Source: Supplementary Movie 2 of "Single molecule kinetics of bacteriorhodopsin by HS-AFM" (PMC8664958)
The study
The authors combine high-speed atomic force microscopy (HS-AFM) with a green laser to follow the light-driven proton pump bacteriorhodopsin (bR), in native purple membranes from Halobacterium salinarum, while the light is controlled.

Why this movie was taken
It shows the cytoplasmic side of the bR-D96N mutant, whose reaction cycle is slowed enough to be followed at ordinary HS-AFM imaging rates, under a single period of green (520 nm) light. The membrane lies on mica in buffer at room temperature. There is no fluorescence: the colour scale is surface topography, by AFM convention brighter for higher. The protein is packed in a lattice of trimers. Large panel: HS-AFM movie. Top right: correlation average of the cytoplasmic surface. Bottom right: rectangle showing the light, black for dark and green for laser on. 1 frame per second, clock printed from 0 to 93 s; scale bar 10 nm.

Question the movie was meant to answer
Does the cytoplasmic surface of bR-D96N differ between dark and light, and if so how, when, and what happens after the light is switched off?

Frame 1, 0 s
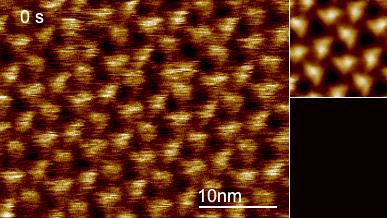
Bacteriorhodopsin is a seven-helix proton pump packed as trimers with lipids in the purple membrane, and here we look down on its cytoplasmic face in the dark. Each monomer holds a retinal bound through a Schiff base. From other work, green light isomerises retinal from all-trans to 13-cis, the Schiff base passes its proton to Asp85, and a proton leaves on the extracellular side. The cytoplasmic half then opens, largely as helix F and the E-F loop swing outward, so that Asp96 can reprotonate the Schiff base and itself refill from the cytoplasm. In D96N that internal donor is gone, so reprotonation is slow and the open, M-like state lasts for seconds, long enough for one scan per second to catch it. The experiment asks whether light rearranges this surface and whether darkness restores it.

With the laser indicator black, the pumps are most likely in their resting, closed state. The protrusions are compact and regularly spaced, about 3.5 nm apart, which fits one per monomer, probably dominated by the E-F loop. Single protrusions look ragged, from scan noise and perhaps loop flexibility, but the correlation average resolves them as well-defined wedges around deep gaps. This is the dark reference.

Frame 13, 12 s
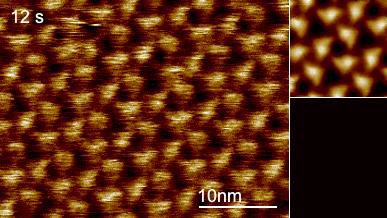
The pumps stay in their resting arrangement for these 12 s of darkness: without photons the retinal has nothing to drive it into the M-like state, so D96N's slow reprotonation step never comes into play. Each monomer's protrusion keeps its place in the trimer lattice, and the outlines only flicker from scan to scan. One neighbouring pair that looked fused at 0 s is partly resolved afterwards, although its members stay closer together than most. At another site two neighbours draw together at 6 s and are apart again at 7 s. With no lasting, shared direction, this is not a switch to the open state; it is probably a mix of scan noise, tip contact and thermal motion of the flexible E-F loop.

The correlation average, which varies slightly from scan to scan and so follows the membrane second by second, shows no trend. The useful control is that repeated tapping by the tip does not visibly open the cytoplasmic side, so a sustained shift under green light would have to exceed this flicker.

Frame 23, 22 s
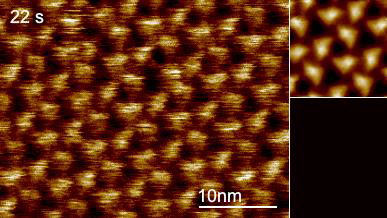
The pumps remain in their resting, closed arrangement through another 10 s of darkness, and no monomer makes a lasting move. Each protrusion stays at its lattice site, and the changes in its outline reverse within a scan or two. One neighbouring pair, for example, blurs together at 12 s, separates at 19 s and merges again at 20 s, and the pair that drew together at 6 s does so again for the single scan at 18 s. A conformational switch lasting seconds should hold its new shape, so this is more likely scan noise and tip contact, perhaps with some E-F loop mobility.

One site is a standing exception: two neighbours that have lain close together since the start remain so, beside a gap that is deeper than most throughout the dark. A local difference in lipid, packing or one altered monomer could explain it. The correlation average is steady scan by scan. The dark baseline now spans 22 s, longer than a state lasting a few seconds, with no sign of spontaneous, membrane-wide opening.

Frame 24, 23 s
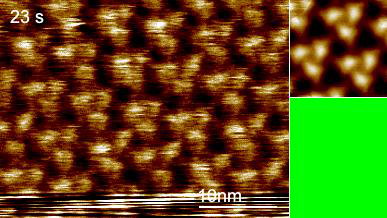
Green light switches the pumps out of their resting state. In the first illuminated scan, protrusions gather into sets of three separated by broader, deeper gaps, and the correlation average agrees, its three formerly separate wedges becoming rounder and closer. Unlike the earlier flicker, this shift is collective and has a consistent pattern.

Underneath, retinal isomerisation and Schiff-base deprotonation have probably let helix F and the E-F loop swing outward, with D96N holding that state. In earlier HS-AFM work the monomers' cytoplasmic parts move away from their own trimer centre, so each cluster is probably a triad from three neighbouring trimers, not a contracting trimer.

The scan seems to catch the opening in progress. The streaked strip is probably a disturbance of the probe at laser onset. Just beyond it the protrusions are still spaced much as in the dark, grouping strengthens row by row, and at the far edge compact triads are already present. If scanning runs upward from the strip, the population opens over a fraction of a second. Wild-type pumps change conformation about 1 ms after illumination [PMC2685002], so this slower build-up probably reflects how often each monomer absorbs a photon.

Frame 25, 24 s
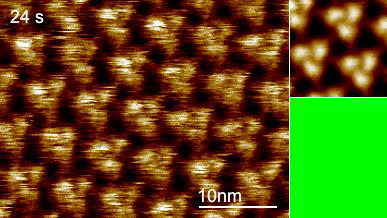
The pumps have completed the shift to the open arrangement, and the whole membrane now shares it. Protrusions near the laser-onset strip, which were still loosely placed at 23 s, have become compact triangular clusters of three with clean gaps between them, matching the far side of the membrane. The three wedges in the correlation average also draw closer and partly merge, so the average follows the change from one scan to the next.

The 23 s scan therefore caught a partly switched population. Each monomer must absorb a photon and deprotonate its Schiff base before opening, and D96N's slow reprotonation lets open monomers accumulate until most are displaced at once. Opening is finished within about a second of the first illuminated rows, far faster than the seconds for which D96N holds the open state. Members of some clusters blur together, probably because outward-swung E-F loops are close and mobile, although scan noise contributes.

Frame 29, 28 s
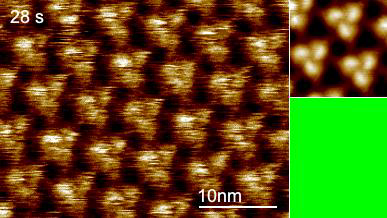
The pumps have reached a steady, mostly open state under continued green light, with the main rearrangement already complete by 24 s. The compact triads and deep gaps between them keep their places for four more seconds across the membrane, with no lasting return toward the more evenly spaced dark pattern.

This is probably a photostationary balance: monomers that recover their Schiff-base proton and close are soon re-excited, while slow D96N reprotonation keeps most open. From other work, the deprotonated M state absorbs near 410 nm, so 520 nm light excites the resting pigment far better than the open one.

Within triads, single protrusions brighten, merge or separate from scan to scan, as when one member stands apart at 28 s. Loop motion, brief closure and tip noise could all contribute. The correlation average, which follows individual scans, is essentially unchanged since 24 s, so these local changes cancel across the membrane.

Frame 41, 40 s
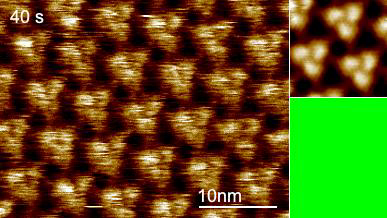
The pumps hold their mostly open state for another 12 s, so green light has now kept the cytoplasmic side displaced for about 17 s. The triads and the deep gaps between them persist across the membrane, with no drift toward the dark pattern. This supports the photostationary balance and shows no progressive loss of responsive pumps. Continued light probably matters here, re-exciting monomers as they close.

Beneath that steady population, single monomers may still be cycling. One triad's member, already apart at 28 s, regroups by 30 s, then stands off again at 38 s, stretched toward a neighbouring triad, and is back by 40 s. In a triad drawn from three trimers, a closing monomer should retreat toward its own trimer centre, so this could be brief reprotonation, closure and reopening. The repeat at one site makes it more suggestive than ordinary flicker, but E-F loop motion or tip contact could also do it. The average is unchanged and would hide such single-molecule events.

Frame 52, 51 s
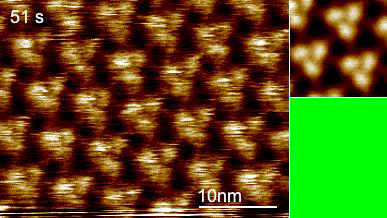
The pumps stay mostly open through another 11 s, so green light has now held the cytoplasmic side displaced for about 28 s. The compact triads and the deep gaps between them persist across the membrane, with no spreading of closed or unresponsive sites. The photostationary balance therefore still fits: monomers that reprotonate and close are probably re-excited before enough of them accumulate to change the lattice.

Local fluctuations continue. One triad loosens at 42 s, its members standing apart, and is compact again by 43 s. The triad just above the scale bar that loosened at 28 and 38 s does so again at 50 s. Brief closure of one or more monomers could do this, but so could E-F loop motion or tip contact, and a single loosened scan cannot separate them.

At 51 s a streak crosses the same edge as the disturbance at laser onset, where each scan appears to begin. It may mark the laser switching off as this scan starts, although the indicator still shows light. The triads are as compact as before, so there is no visible closure yet.

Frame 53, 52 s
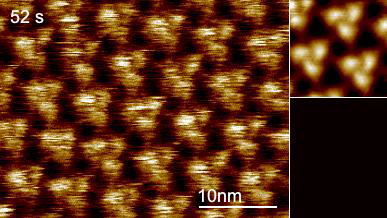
The laser has gone off, but most pumps are still open in this first dark scan. Compact triads and the deep gaps between them remain across the membrane, so the cytoplasmic side does not need ongoing illumination to stay displaced for a second or so. Opening was complete within about a second, whereas closing lags. That fits the mutation: without Asp96, the Schiff base must probably wait for a proton to arrive from the cytoplasm, and until it does helix F and the E-F loop stay swung out.

A few triads look looser, with one member standing slightly apart from its partners. These could be the first monomers to reprotonate and retreat toward their own trimer centres, but similar loosening came and went under light, so one scan cannot show closure. The correlation average, which follows single scans, is also still that of the light. The streak at 51 s now looks more likely to mark laser switch-off; if it does, and scans begin at that edge, the pumps may already have been in darkness for between one and two seconds.

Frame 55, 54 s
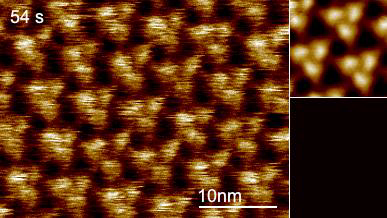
The pumps have begun to close, at some sites completely and at others not at all. By 53 s one triad in the middle of the membrane, already looser at 52 s, has come apart into compact, slanted protrusions like the dark-state wedges, and a second triad to its right, compact at 52 s, has come apart too. Both stay apart at 54 s. The neighbour between them loosens over the same two scans, and a few other triads have a detached member. Many triads remain compact, so the membrane is now a mixture of states.

Displacement that holds for two scans, with more sites joining, is better evidence for closure than the brief loosening under light. Each Schiff base probably waits independently for a proton from the cytoplasm; once it reprotonates, helix F and the E-F loop swing back toward the monomer's own trimer centre, and no green photon reopens it. Loosening in adjacent triads, and of several members of one triad within a second, might hint at coupling, but chance could explain so few sites. The correlation average has moved only about 15% of the way back to its dark form, as expected if most monomers are still open.

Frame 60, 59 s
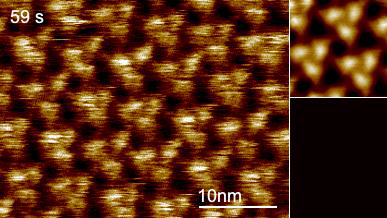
The pumps go on closing site by site, and about eight seconds after the light went off the membrane is still a mixture. One triad is compact at 54 and 55 s, loosens at 56 to 57 s, and by 59 s its three members stand clearly apart. In the triad just above, one member detaches by 56 s and stays off through 59 s, while a neighbour beside them remains closely grouped throughout. The triads that had loosened in the middle of the membrane stay loosened.

Such staggered, lasting changes fit independent waiting times for Schiff-base reprotonation, which in D96N probably span many seconds. Three members separating within a few seconds could also reflect coupling between touching monomers, which earlier HS-AFM work reported for triads, but one site cannot show it. The correlation average loosens step by step along with the single triads: about a third of the light-induced displacement has now been lost, and the loss is gradual because a growing minority of sites has closed while the rest hold on.

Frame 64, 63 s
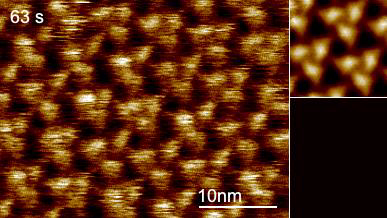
The pumps keep closing one site at a time, and about 12 s after light-off the membrane is still mixed. In the triad just above the scale bar, one member is a compact, slanted protrusion clear of its partners by 61 s and stays so. The other two still touch at 62 s and have drawn apart at 63 s, within a single scan. The triad above it stays grouped through 62 s, then shows one member standing off at 63 s, a new candidate for closure but so far only one scan. Toward the left, the loosened triads stay loosened or separate further, while others nearby remain compact.

Sites that loosen and stay loose probably hold monomers whose Schiff base has regained its proton, letting helix F and the E-F loop return toward their own trimer centre; the compact ones are probably still waiting. With the green light off, closed pumps are not re-excited, so closures accumulate. The correlation average shows better separated members, with a little under half of the light-induced displacement now undone.

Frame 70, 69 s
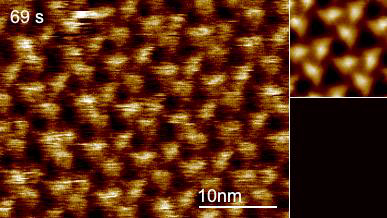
The pumps have moved more than halfway back toward their resting arrangement, about 18 s after light-off, with many sites still lagging. A run of triads gave way after 63 s: three in the upper part of the membrane came apart at 64 to 65 s and another to the left of the scale bar by 67 s. About half of the triads now show single, evenly spaced protrusions. The site two triads above the scale bar is clearly apart at 69 s, which strengthens the case for closure there.

One triad left of the centre shows why waiting times matter: an outer member stands off at 65 s, the group is blurred together again by 68 s, and the member is apart at 69 s. It may be near closing, but loop motion or tip contact could explain the reversal. A triad below it remains compact, probably still awaiting Schiff-base protons.

The correlation average shows better separated wedges, with a bit over 60% of the light-induced displacement undone. A gradual mean recovery is what staggered closures produce: single sites let go within a second or two, at different times.

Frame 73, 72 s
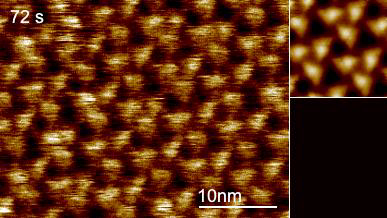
The pumps continue to close, and about 21 s after light-off roughly a quarter of the light-induced displacement remains, so the return is well advanced but not finished. The triad two above the scale bar and one beside the bar complete their separation at 70 s, and another near the upper left comes apart at 72 s. In the triad left of centre that blurred and separated earlier, one member stays apart as a compact, slanted protrusion from 70 through 72 s. That persistence makes closure more likely than the loop motion or tip contact I allowed for at 69 s. Its other two members still touch.

The triad below and to its left is still compact, with two members fused into one elongated protrusion in every scan. They are probably monomers still awaiting Schiff-base protons, although a locally blurred pair of closed loops could look similar, as some did before illumination.

The correlation average sharpens again over these three seconds, as expected while several triads, scattered over the membrane, still hold open monomers.

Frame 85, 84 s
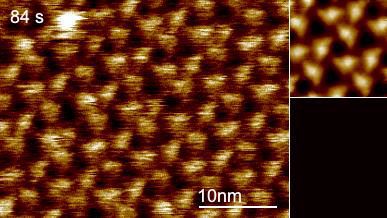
The pumps are close to their resting arrangement by about 33 s after light-off, with roughly a sixth of the light-induced displacement left. Most monomers keep single, compact protrusions at regular spacing. Late closures still arrive one site at a time: a triad near the left edge comes apart at 78 s and one near the right edge at 79 s, each within a scan and each lasting.

One triad near the middle, still grouped at 73 s, has its three members apart from 74 s through 80 s. It draws together again at 81 s and is only partly separated at 84 s. Several seconds apart suggests late closure. The relapse lasts longer than the usual flicker; loop motion or a changed tip contact are possible, since no green light is there to drive reopening, though a return toward the open form cannot be excluded.

The triad to the lower left has stayed compact in every scan since the light, unlike its appearance before it, which favours monomers still waiting for protons over local blur. The very tall spot at 84 s, where the scan had been streaky throughout, is probably loose material, not a pump opening.

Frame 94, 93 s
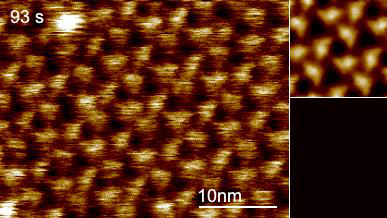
The pumps are back in their resting, closed arrangement at nearly every site by the end, about 42 s after light-off. Monomers across the membrane keep their places as compact protrusions, and the correlation average has lost all but about a tenth of the light-induced displacement.

The last clear closures fall in this interval. The compact triad in the lower left loosens at 86 s, regroups at 87 s, then stands apart from 88 s through 93 s. The one near the upper left edge, two of whose members had still touched, is apart from 89 s onward. Both hold, so these are probably very late closures, Schiff bases having waited more than 35 s for a proton. A few sites never finish: left of centre two members still touch at 93 s, and the triad near the middle that had drawn together again stays loosely grouped. They may still be open, but loop motion and tip contact remain plausible.

The tall spot keeps its place throughout, as adsorbed material would.

Overall, light opens the cytoplasmic face within about a second, whereas D96N closes site by site over tens of seconds, consistent with reprotonation limiting the cycle.

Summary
Bacteriorhodopsin pumps protons when light isomerises its retinal. From other work, the Schiff base then gives up its proton and the cytoplasmic half opens as helix F and the E-F loop swing outward. D96N lacks the internal donor that refills the Schiff base, so the open state lasts for seconds.

In darkness (0–22 s), monomers kept compact, mostly separate protrusions at fixed lattice sites. With green light, protrusions gathered into threes during the 23 s scan and formed compact triads across the membrane by 24 s. Each triad probably joins monomers from three neighbouring trimers. The pumps stayed mostly open until the laser went off at about 51–52 s, probably because monomers that closed were soon re-excited. Triads were still intact at 52 s. From 53 s they came apart site by site: about 45% of the displacement was undone at 63 s, about 60% at 69 s and about three quarters at 72 s. Two triads held on until 88–89 s, and at 93 s the surface closely resembled that at 0 s apart from a few sites.

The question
Yes, the cytoplasmic surface differs between dark and light, and the movie answers this clearly. Separate protrusions (0 s) become compact triads with wider gaps (24 s), and the correlation average, which follows single scans, shows the same change. Opening begins in the first illuminated scan (23 s) and is complete within about a second. After light-off the triads persist briefly (52 s), then return toward the dark pattern with a time constant of about 17 s. By 90–93 s less than about a tenth of the displacement remains, so the change is almost fully reversible.

The movie answers the mechanism only partly: it shows surface displacement, not helices or protons. The study's recording with five light periods repeats the fast rise and slow return each time, whereas its wild-type recording shows extra scan-to-scan flicker under light that fades within a second or so of darkness. That supports the mutation as the cause of the lag, but only spectroscopy could tie it to Schiff-base reprotonation. Noise at single sites limits exact closing times.

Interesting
1. Compact and separated triads coexist from 53 s onward, and single triads often come apart within one scan (53, 63, 88 s). Closure is staggered, which I hold with good confidence. Members of one triad seem to close closer together in time than chance, but this fades when only their non-overlapping outer parts are compared, so coupling is only possible. Many light-off periods could be scored per monomer and tested against independent waiting times, then compared with sparse D96N diluted among non-opening pumps.

2. Under steady light one triad loosens at 28 s, 38 s and 50 s, regrouping in between. This could be a single pump closing and reopening, but confidence is low, because two neighbours elsewhere also draw together for single scans in the dark (6 and 18 s). Event frequency should change with light intensity if it is photocycling, and with tapping force if the tip causes it. Faster scanning would resolve dwell times.

3. In many open triads at 24 and 52 s, the same-placed member looks tallest. Symmetry predicts equivalent members, so tip shape or scan direction is likelier than real inequality. Rotating the scan direction and changing tips would tell: a molecular difference should rotate with the lattice.

